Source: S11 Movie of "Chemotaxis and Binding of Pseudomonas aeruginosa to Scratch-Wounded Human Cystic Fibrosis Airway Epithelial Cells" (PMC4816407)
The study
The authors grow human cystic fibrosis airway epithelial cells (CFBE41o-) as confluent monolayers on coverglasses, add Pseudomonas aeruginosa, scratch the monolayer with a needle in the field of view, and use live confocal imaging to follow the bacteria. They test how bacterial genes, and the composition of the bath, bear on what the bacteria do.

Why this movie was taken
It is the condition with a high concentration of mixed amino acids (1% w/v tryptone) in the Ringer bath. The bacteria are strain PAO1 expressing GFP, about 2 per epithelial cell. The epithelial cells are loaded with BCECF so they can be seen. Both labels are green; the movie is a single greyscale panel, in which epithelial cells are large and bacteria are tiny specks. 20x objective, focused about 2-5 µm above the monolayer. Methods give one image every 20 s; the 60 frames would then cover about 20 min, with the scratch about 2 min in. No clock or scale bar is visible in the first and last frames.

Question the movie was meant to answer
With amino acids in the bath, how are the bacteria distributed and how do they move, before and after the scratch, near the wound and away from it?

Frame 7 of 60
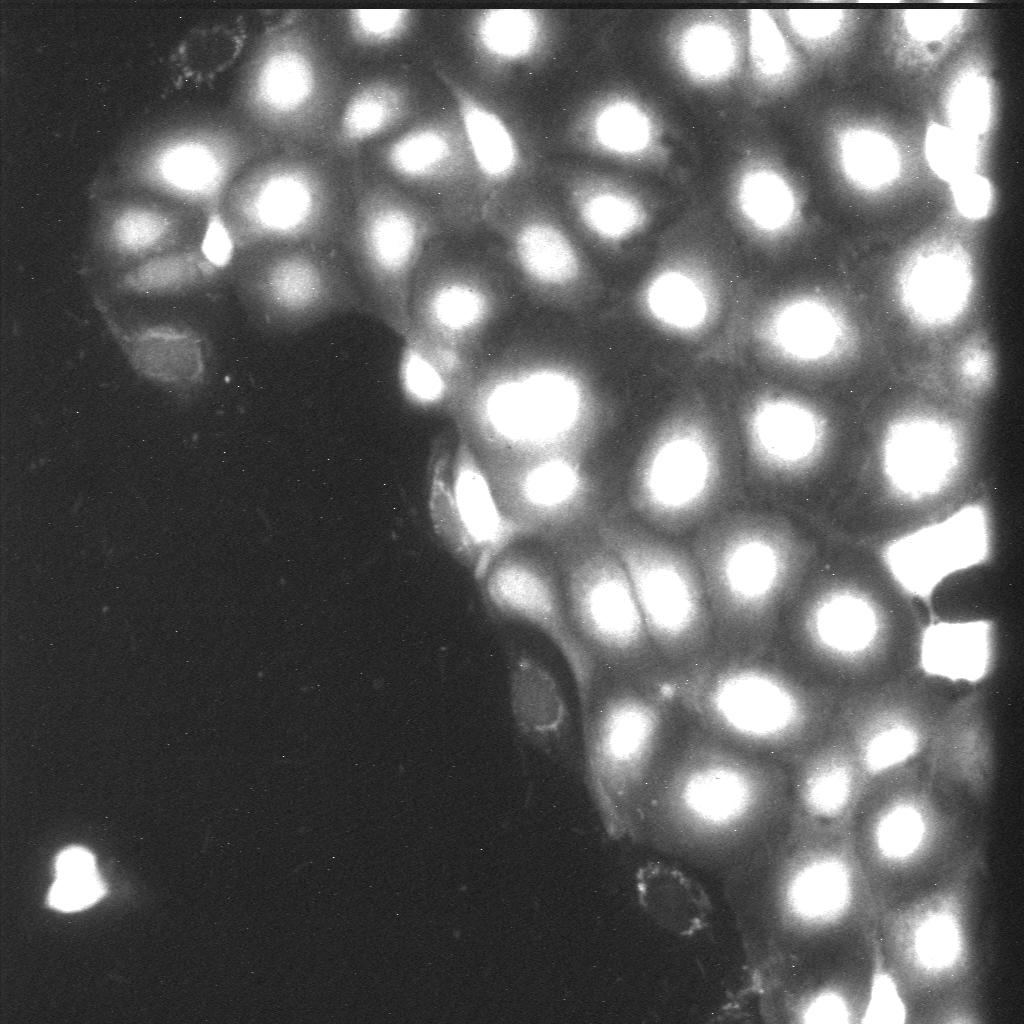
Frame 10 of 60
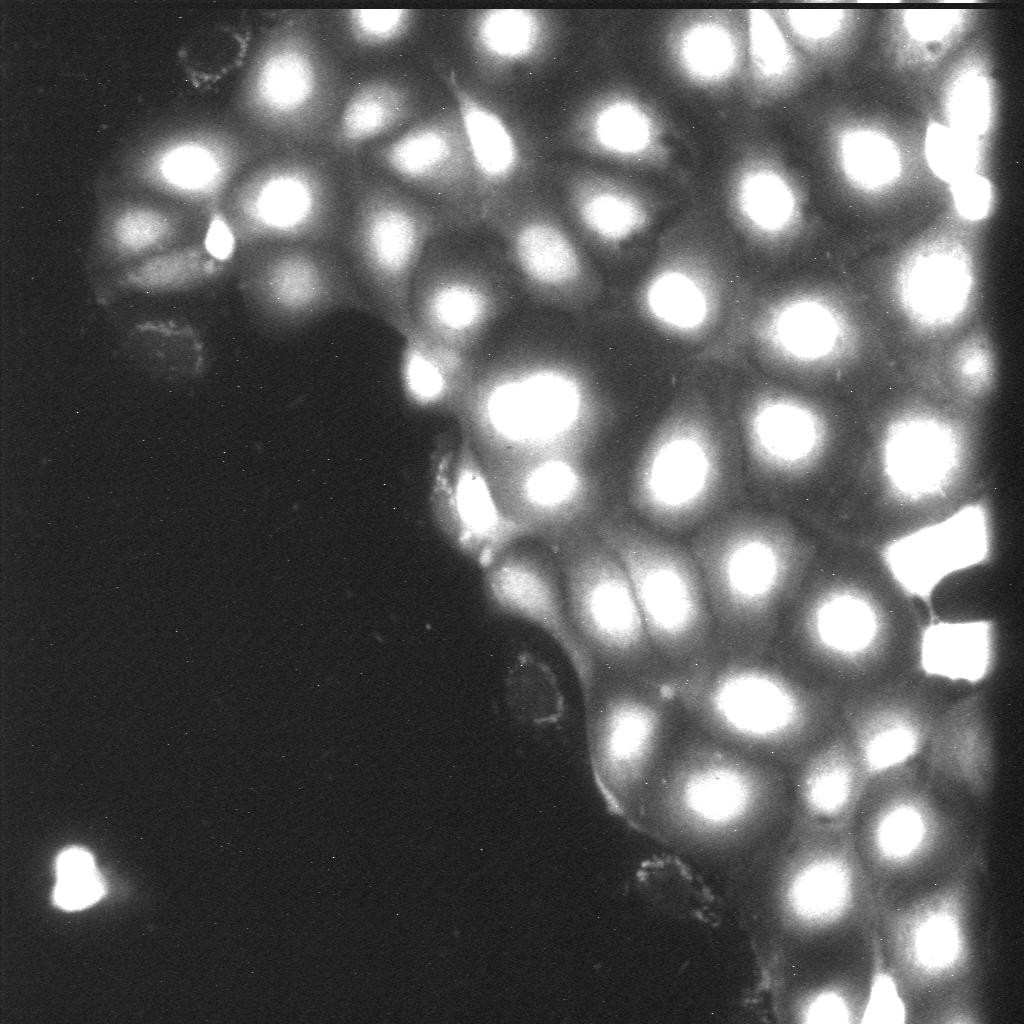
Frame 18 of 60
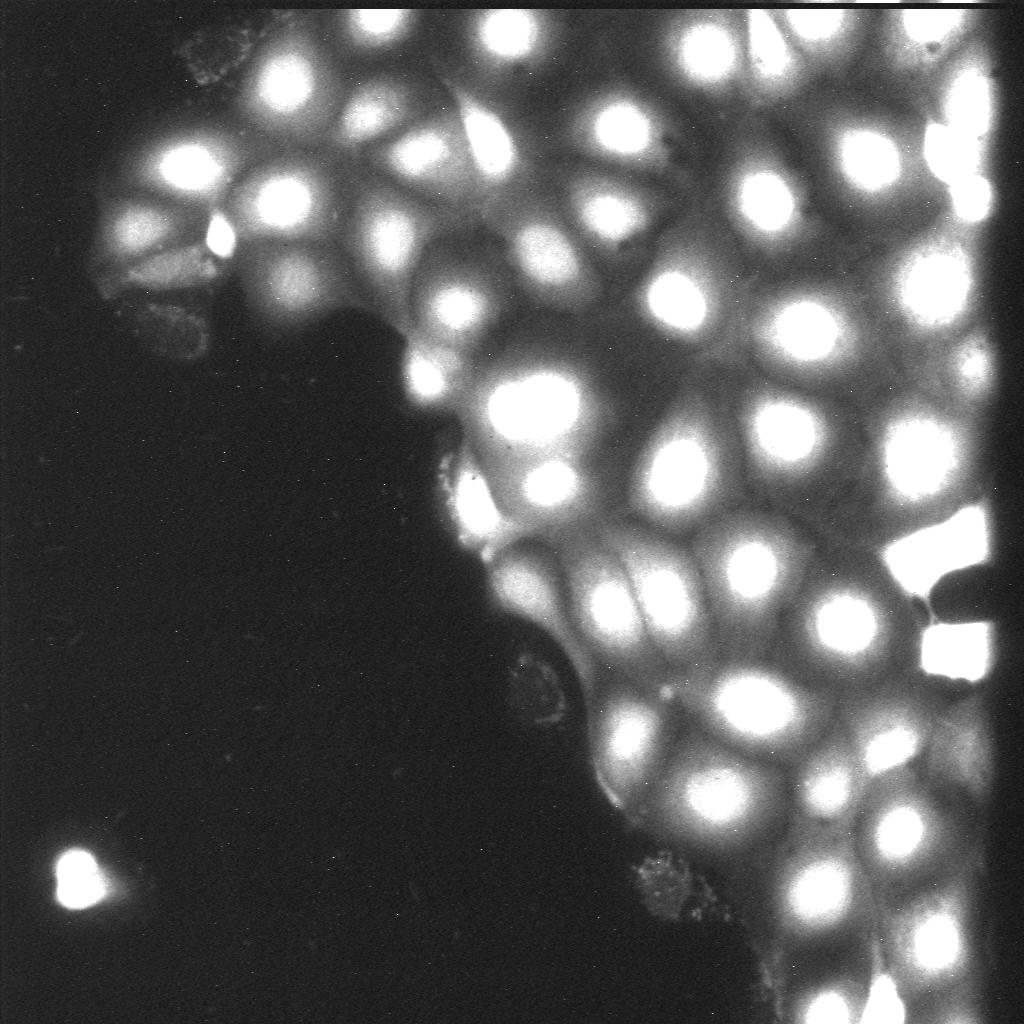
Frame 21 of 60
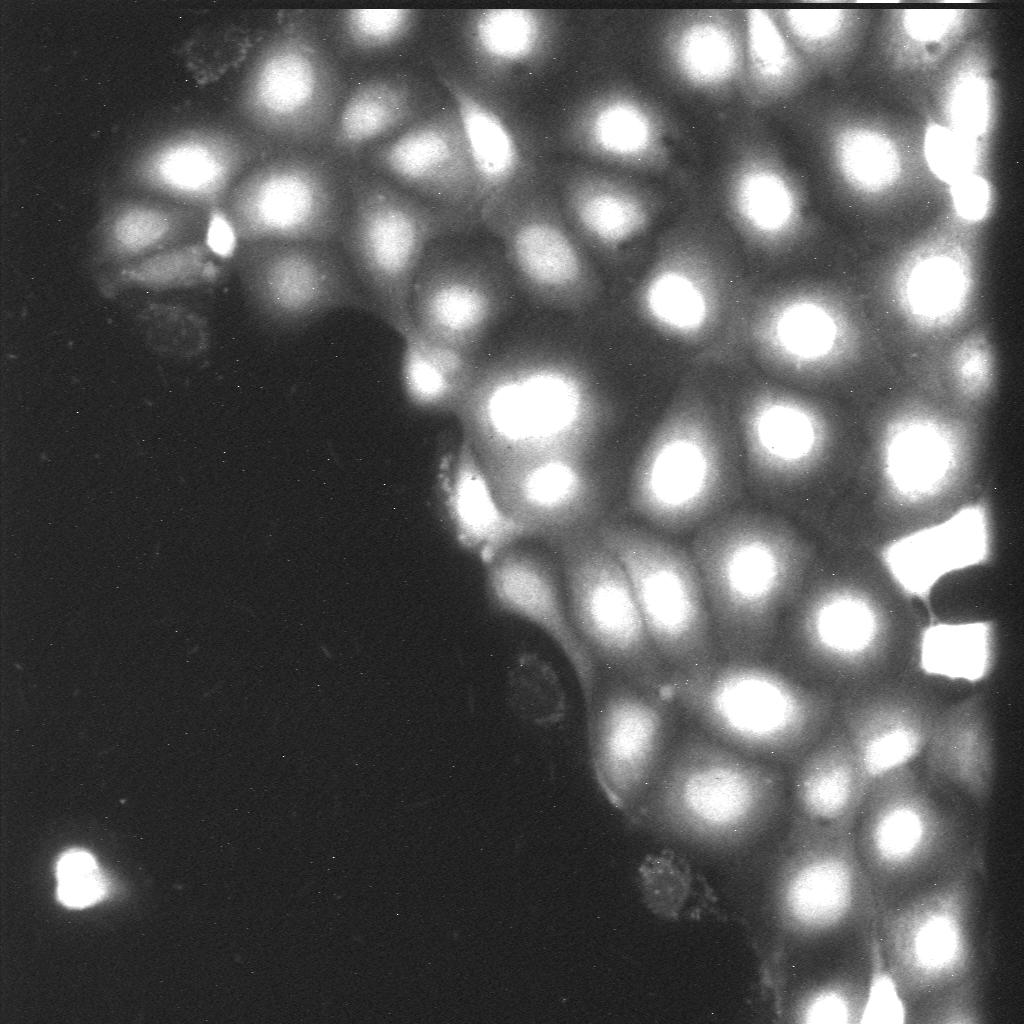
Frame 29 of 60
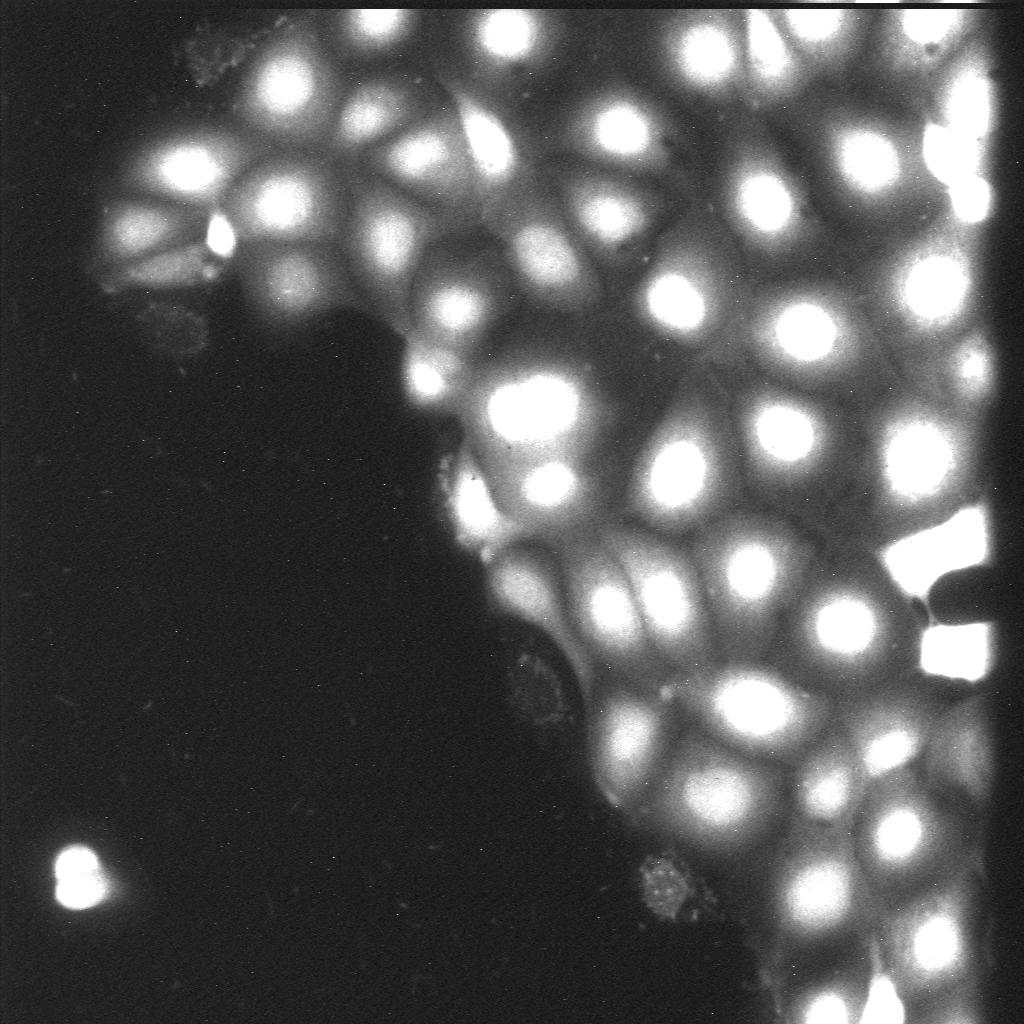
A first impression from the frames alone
PAO1 keep visiting the wound but never build up on dead cells when tryptone is in the bath. Seen: soft specks and short streaks change position between images over both the bare area and intact cells. No ghost or border cell gains a lasting, growing cluster in about 18 min, although several cells lost most of their dye within one interval. Known: PctA/B/C sense amino acids, and a high uniform background can saturate receptors or flatten the relative gradient. Inference: the bacteria are present and mobile but get no usable directional cue, so the amino-acid part of the leaked material is probably what normally draws them. Other leaked solutes such as ATP are apparently not enough to cause obvious massing here. Tryptone could also reduce adhesion or alter swimming.

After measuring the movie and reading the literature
Amino-acid bath keeps bacteria from massing at wound
When the bath already contains plenty of amino acids, swimming Pseudomonas still cross a scratch in an airway cell layer but do not pile up on the damaged cells, as the source paper itself reports and plots.

Two things cannot be tested here: direction of swimming, because images 20 s apart give no tracks, and a before/after fold change, because cells in the later wound are partly saturated. There is one tryptone movie.

When airway cells are torn, PAO1 normally mass at the wound and some stay. With tryptone, specks and streaks still change place over bare glass and intact cells, but average 1.9 per unit area in frames 18-32, against 11.3, 9.2 and 25 in tryptone-free S9, S6 and S7, and 1.3 falling to 0.7 in the mutant lacking three amino-acid receptors. Newly fixed spots around the wound at the end number 8 with tryptone, 46, 27 and 124 in the three tryptone-free movies, and 0 in the mutant.

All 8 lie on the four ghost cells. They fit changing cell texture: the lower-right ghost fills as a spotted nucleus and the top one contracts from a ring. No evident growing cluster forms on 0 of 4 ghosts' surfaces, that is, none of the four, though one or two attached bacteria are not excluded.

Several measurements weaken the contrast. Specks are about half as bright as in S9 and near the detection limit; a lower threshold leaves 2.8-fold at the peak and 1.5-fold early and late. Counts rise modestly at frames 19-30 and then fall three-fold, in step with the intact monolayer, so "keep visiting" is only roughly right and a whole-field change is plausible. Moving specks dwindle on 2 of 3 dead cells in S9 too, so that measure does not prove lack of binding. Specks are denser near the edge in the tryptone movie, perhaps debris flicker.

The best explanation is that uniform amino acids mask the amino-acid cue. The mutant's similarity supports this; mechanism is inferred, and altered swimming or adhesion is not excluded. "No usable cue" is too strong: the authors' means still show about nine-fold at 2-5 min with tryptone, against about 82-fold without (my reading of Fig 6G).

None of the main claim is new. It was predicted in the Introduction, reported in the abstract and Results, drawn from this recording in Fig 6C and 6F, and averaged in 6G; ATP and glucose are set aside in the Discussion. What is added is small: the movie caption's "unaffected" exceeds the paper's own Fig 6G. The nearest other paper opened shows H. pylori reaching gastric lesions within minutes.

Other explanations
1. Tryptone changes swimming or adhesion rather than sensing. For: not separated by any movie; failure to bind may follow failure to arrive. Against: moving streaks persist; loss of pctABC looks similar without tryptone. About 12%.
2. Fewer or dimmer bacteria, or other focal height, in this recording. For: specks about half as bright as S9; parallel rise and fall over wound and monolayer; the gap shrinks with a lower threshold. Against: fixed-texture sharpness steady, replicates in Fig 6G agree. About 12% as sole cause; probably contributes to the size of the gap.
3. Too little leakage. Against: ghosts lost most dye within an interval of the scratch; 3 of 4 lose more from frame 7 to 11, the top one does not. About 1%.
4. Brightening ghosts carry bacterial clusters. Against: fixed spots in contracted nucleus-like bodies, similar dead nuclei in S7. Dye not identified; a few attached bacteria not excluded.

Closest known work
PMC4816407 (opened; the source): same movie, same result, same explanation; nothing of the main claim is left as new. Next nearest, PMC4102597 (opened, passages): H. pylori accumulates at gastric microlesions within 5 min, cheY- and motility-dependent; different organism, attractant not identified. PMC11142651 (opened, passages): Salmonella attracted to serum largely via serine and Tsr; different organism and source, no uniform-background test in the passages read. PMC6974571 (search abstract only): ligands of PctA/B/C, no wounds. PMC11168685 (search abstract only): P. aeruginosa on CFBE41o- cells sensing potassium efflux, a different cue.

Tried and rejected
First detector run returned no output; replaced in a check. First persistent-spot count failed its positive controls because it included intact cells (gains about equal to losses in S9 and S6); redone with intact cells masked, it separates S9, S6 and S7 from main and S10 at the end, although gains and losses in S6 are about equal by then (27 vs 30) and main loses 14 for 8 gained. Fixed-spot density on ghosts did not separate cases, and moving-speck density on ghosts falls on 2 of 3 S9 dead cells too, so neither is used as proof of no binding. Pre-wound counts in main rejected (saturation).

